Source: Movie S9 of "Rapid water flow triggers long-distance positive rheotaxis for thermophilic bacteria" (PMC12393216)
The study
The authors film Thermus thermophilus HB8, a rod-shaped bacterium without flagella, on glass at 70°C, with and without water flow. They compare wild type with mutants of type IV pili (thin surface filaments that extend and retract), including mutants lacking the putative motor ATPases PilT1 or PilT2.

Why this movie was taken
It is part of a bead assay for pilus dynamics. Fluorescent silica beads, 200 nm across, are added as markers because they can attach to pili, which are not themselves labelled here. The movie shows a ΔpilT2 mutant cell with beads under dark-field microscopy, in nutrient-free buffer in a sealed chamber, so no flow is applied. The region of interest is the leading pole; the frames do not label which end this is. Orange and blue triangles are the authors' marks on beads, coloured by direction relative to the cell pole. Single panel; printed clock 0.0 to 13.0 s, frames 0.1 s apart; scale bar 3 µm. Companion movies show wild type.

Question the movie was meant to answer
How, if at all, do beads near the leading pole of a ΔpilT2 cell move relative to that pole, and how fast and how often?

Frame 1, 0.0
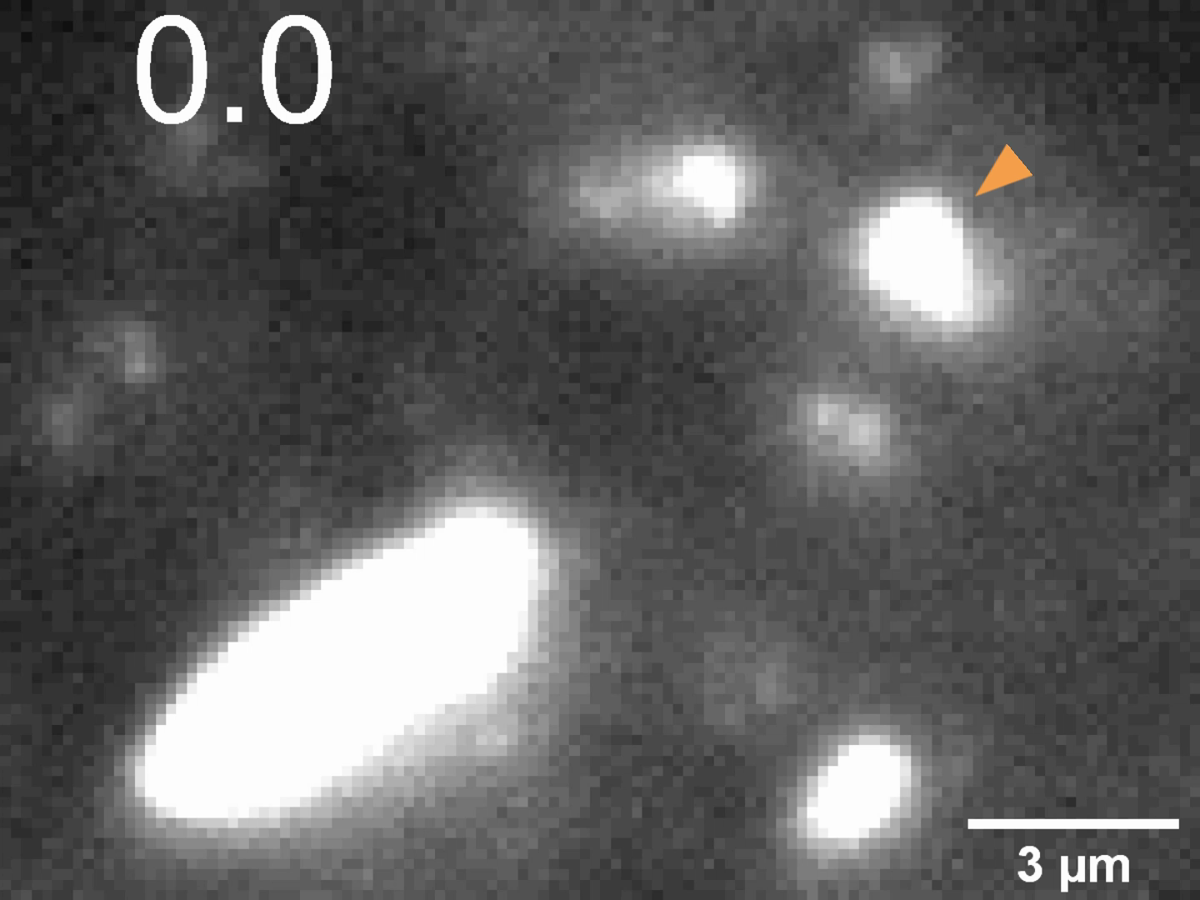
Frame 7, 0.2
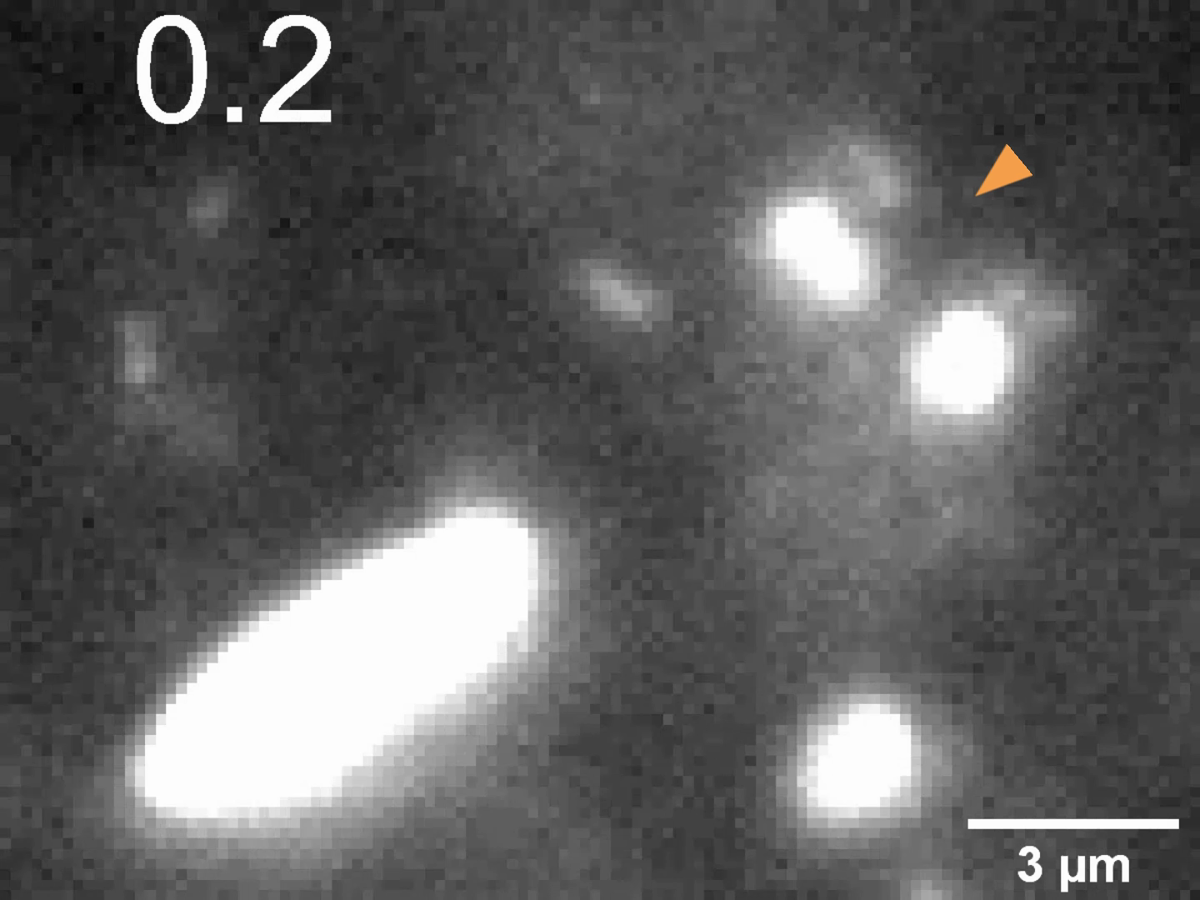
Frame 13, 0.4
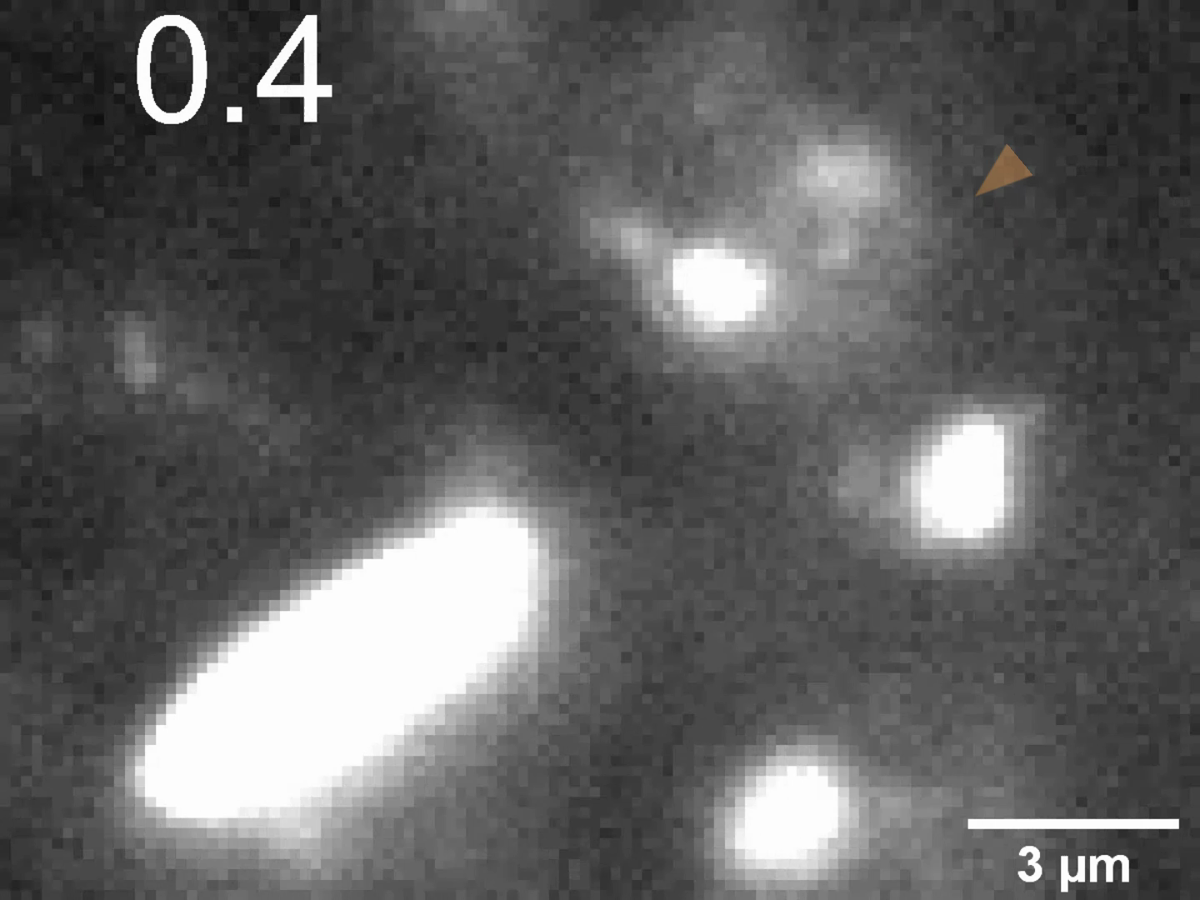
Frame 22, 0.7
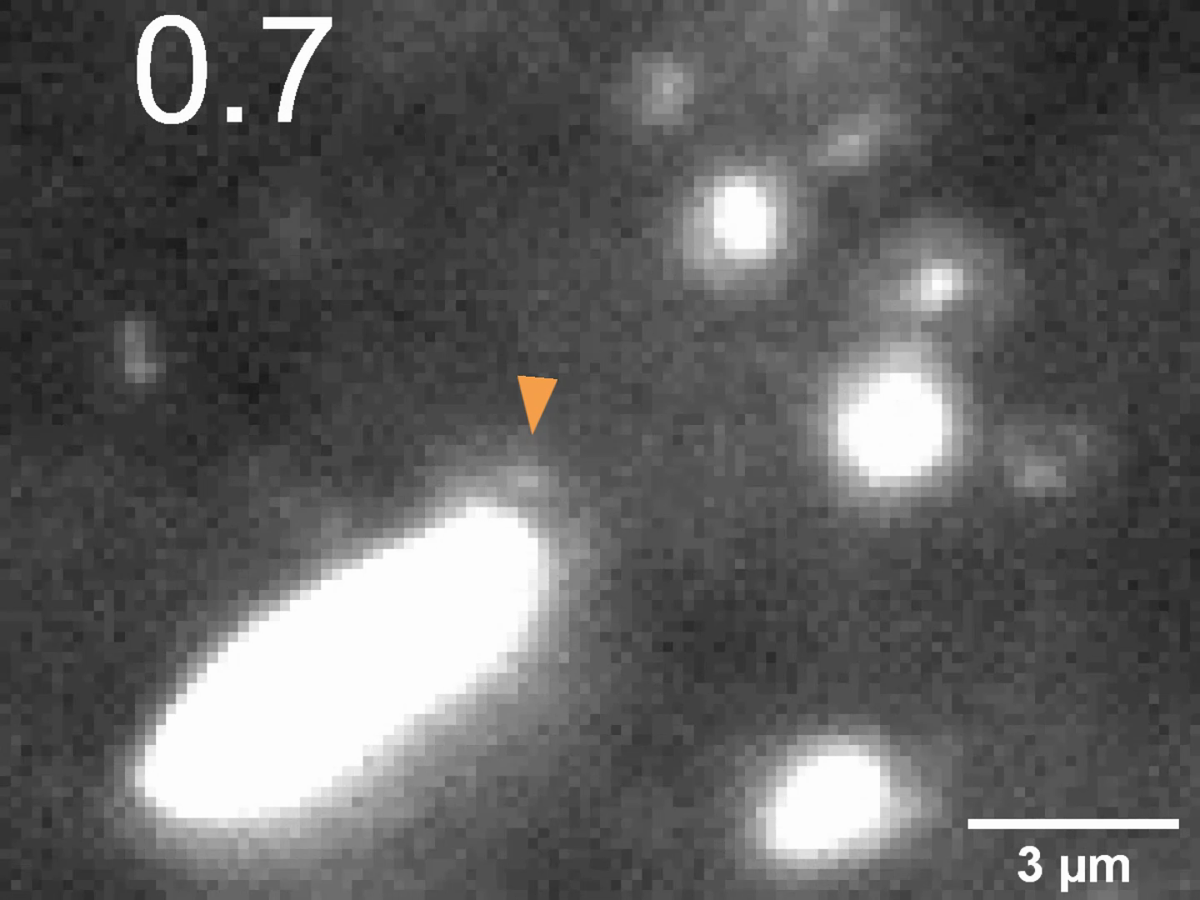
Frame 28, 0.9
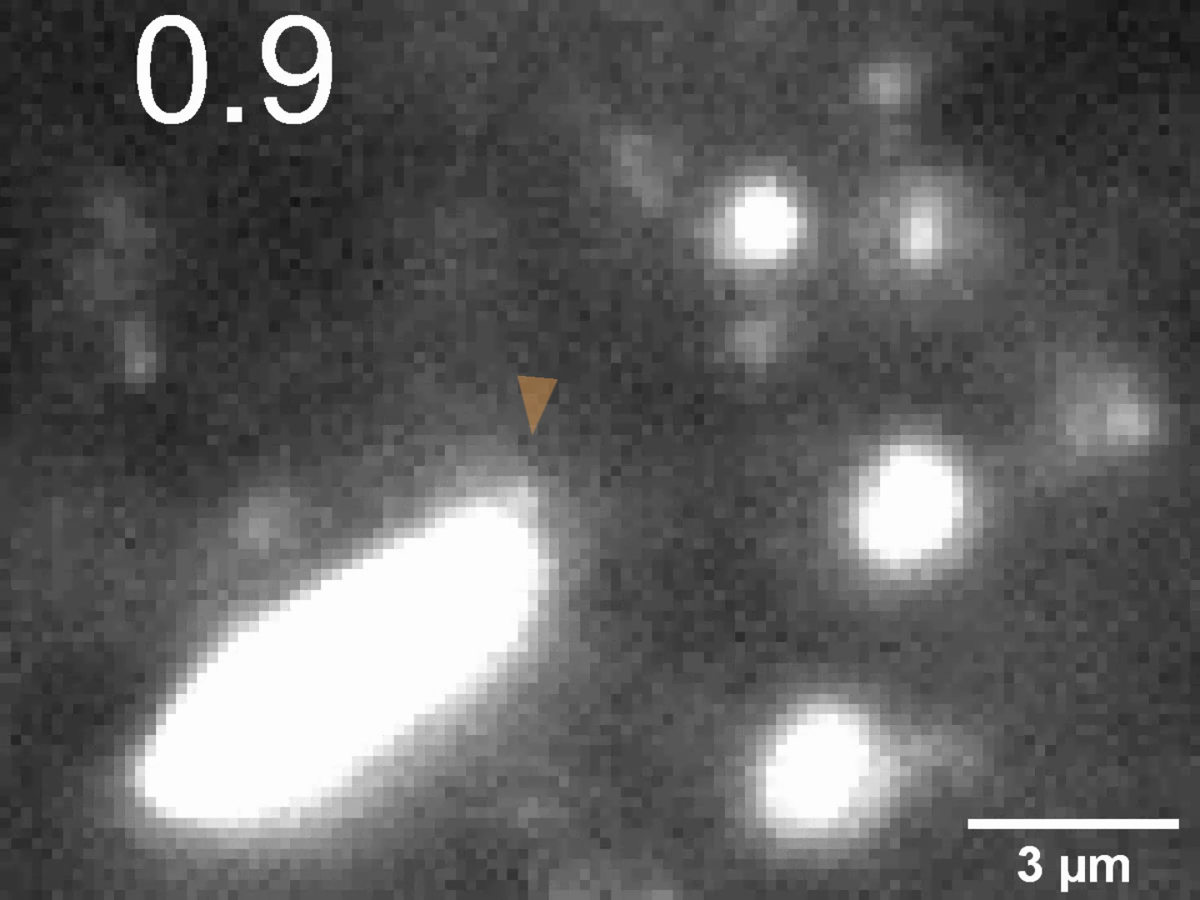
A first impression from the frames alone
Marked inward trips are slow for wild type, and bead drag cannot easily explain it. Seen: the bright bead averages about 1.8 µm/s inward and the small bead 1.2 to 1.3 µm/s, while the outward trip runs at about 1.1 µm/s. Established: reported wild-type values are about 3 µm/s for retraction and 1 µm/s for extension. Stokes drag on a 200 nm sphere in 70 °C water at 2 µm/s is of order 0.001 to 0.002 pN, and only several times that for a micrometre clump, whereas type IV pilus motors in other bacteria pull with tens of pN or more. Also, the larger cargo here is not the slower one. Inference: this weakens the drag explanation in my summary and points to slower or more interrupted retraction without PilT2, for example PilT1 working alone or partly unpowered disassembly. Pauses, foreshortening and very few events remain alternatives.

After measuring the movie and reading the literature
Slow bead reeling in motor mutant, not drag
In one filmed bacterium lacking one of two pilus motors, two tracked beads are reeled in more slowly than in normal cells, and the estimated water resistance on them is about a thousand times too small to explain it; the slowing itself is already the source paper's result.

Two tests that would settle the matter cannot be run here: beads of several sizes, and bead tracks in cells lacking PilT1. The paper has bead data only for wild type and ΔpilT2. What follows therefore concerns two trips in one mutant cell.

Both named trips are real. The bright bead first looked like a free particle, with jumps of up to 1 µm per 0.1 s. Split by direction, its distance to the pole falls steadily at 1.84 µm/s while it swings widely sideways; the variance ratio is 12.9, against 1.35 and 1.84 in two unmarked blobs. That fits a bead on a shortening filament, although no filament is visible. The small bead goes out at 1.22 and in at about 1.4 µm/s.

Several measurements are less tidy. The bright bead stalls and bounces after 2.4 s, just beyond the reader's window. The tether signature is weak in the small bead and absent in a second outward bead. Two beads overlap at the small bead's turn. One unmarked blob is itself slightly anisotropic.

All four wild-type trips I fitted, three in S7 and one in S8, are faster, at 2.6 µm/s or more; one of the four rests on four points and may be mislinked. The firm comparison is the paper's: 1.27 ± 0.41 µm/s over 22 trips against 3.04 ± 0.81 over 19. The slowing is therefore the source paper's own finding.

Drag does not explain it. From the bright bead's own sideways diffusion it is about 4 fN, at most a few times more, and 1.4 fN for a single 200 nm bead. The paper puts the force limit of a mutant pilus at 24 pN, from detachment in flow. The reader's other argument, that the larger cargo was faster, is one pair and proves little.

Slower retraction by the remaining motor, PilT1, is the simplest reading but is inferred. The same mutant also extends more slowly on average, which loss of a retraction motor alone does not obviously predict. Pauses and foreshortening may contribute.

Nearest opened work outside the source is Vibrio without PilU, 1.3 to 2-fold slower, also without load; Pseudomonas without PilU is unchanged. A gonococcal PilT2 paper is cited for the same effect but was not opened. What is left is a control calculation: these beads load the pilus hardly at all. I saw only the legends of Figs S10 and S11, since the file would not open as images.

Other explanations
1. Viscous drag of clumped beads (about 3%). For: A is larger than a single bead and saturated. Against: size of the force; A is the faster trip, but that is one pair.
2. Diffusion mistaken for retraction: bead A about 3%, small bead about 10%. For: near-linear MSD, steps to 10.8 µm/s; weak anisotropy of the small bead and 0.2 for a second bead. Against: for A, ratio 12.9 against 1.35 and 1.84 in two unmarked blobs; for the small bead, a straight-line approach.
3. Pauses lower the averages (about 15% as a contributor). For: A's stall after 2.4 s, the small bead's slow end. Against: slopes inside the windows used; the paper measured directional stretches over 0.5 s.
4. Foreshortening (about 10% as a contributor). Not excluded in a single view; should affect both strains.
5. General effect of the mutation on pilus or energy state (about 15%). For: extension also falls, 1.01 to 0.65 µm/s. Against: the small bead went out at 1.22 µm/s here.
6. PilT1 alone or partly unpowered disassembly: cannot tell. The paper's bead data cover wild type and ΔpilT2 only.

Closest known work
Nearest opened: PMC12393216 (source): same assay, same slowing, more trips. Left as new: only the bead-drag estimate.
Nearest opened elsewhere: PMC6821130: V. cholerae ΔpilU retracts 1.3-fold slower with free labelled pili, 2-fold slower with 2-fold less force on micropillars. Same kind of effect, including near zero load, so that idea is not new in kind; differs in organism and size.
Kurre et al. 2012, Mol Microbiol 86:857 (PilT2 enhances gonococcal retraction speed): not opened; known from citations in PMC3691265 (opened) and PMC10790696 (opened). Shared gene names do not prove orthology.
PMC11868832 (opened): P. aeruginosa ΔpilU, no speed change; a counterexample.
PMC12024867 (opened): same group's review with the wild-type speeds; natural competence persists without both PilTs.
PMC5142622 (opened): halved PilT ATPase rate leaves gonococcal crawl speed unchanged.

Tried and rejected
Free diffusion for A: suspected first, rejected by the radial/tangential split. Plain random walk at D = 0.6-1.2 µm²/s: 0.3-1.8% of runs approach as far. Free tether origin: a ridge that includes the pole. A after 2.6 s at one threshold: merges with the cell, so variable threshold, rough. The anisotropy test on the small beads was inconclusive: 3.2, 4.0 and 0.2. A fourth-trip fit in S7 (5.7 µm/s, four points) is not relied on. Supplement figure images: could not be opened.

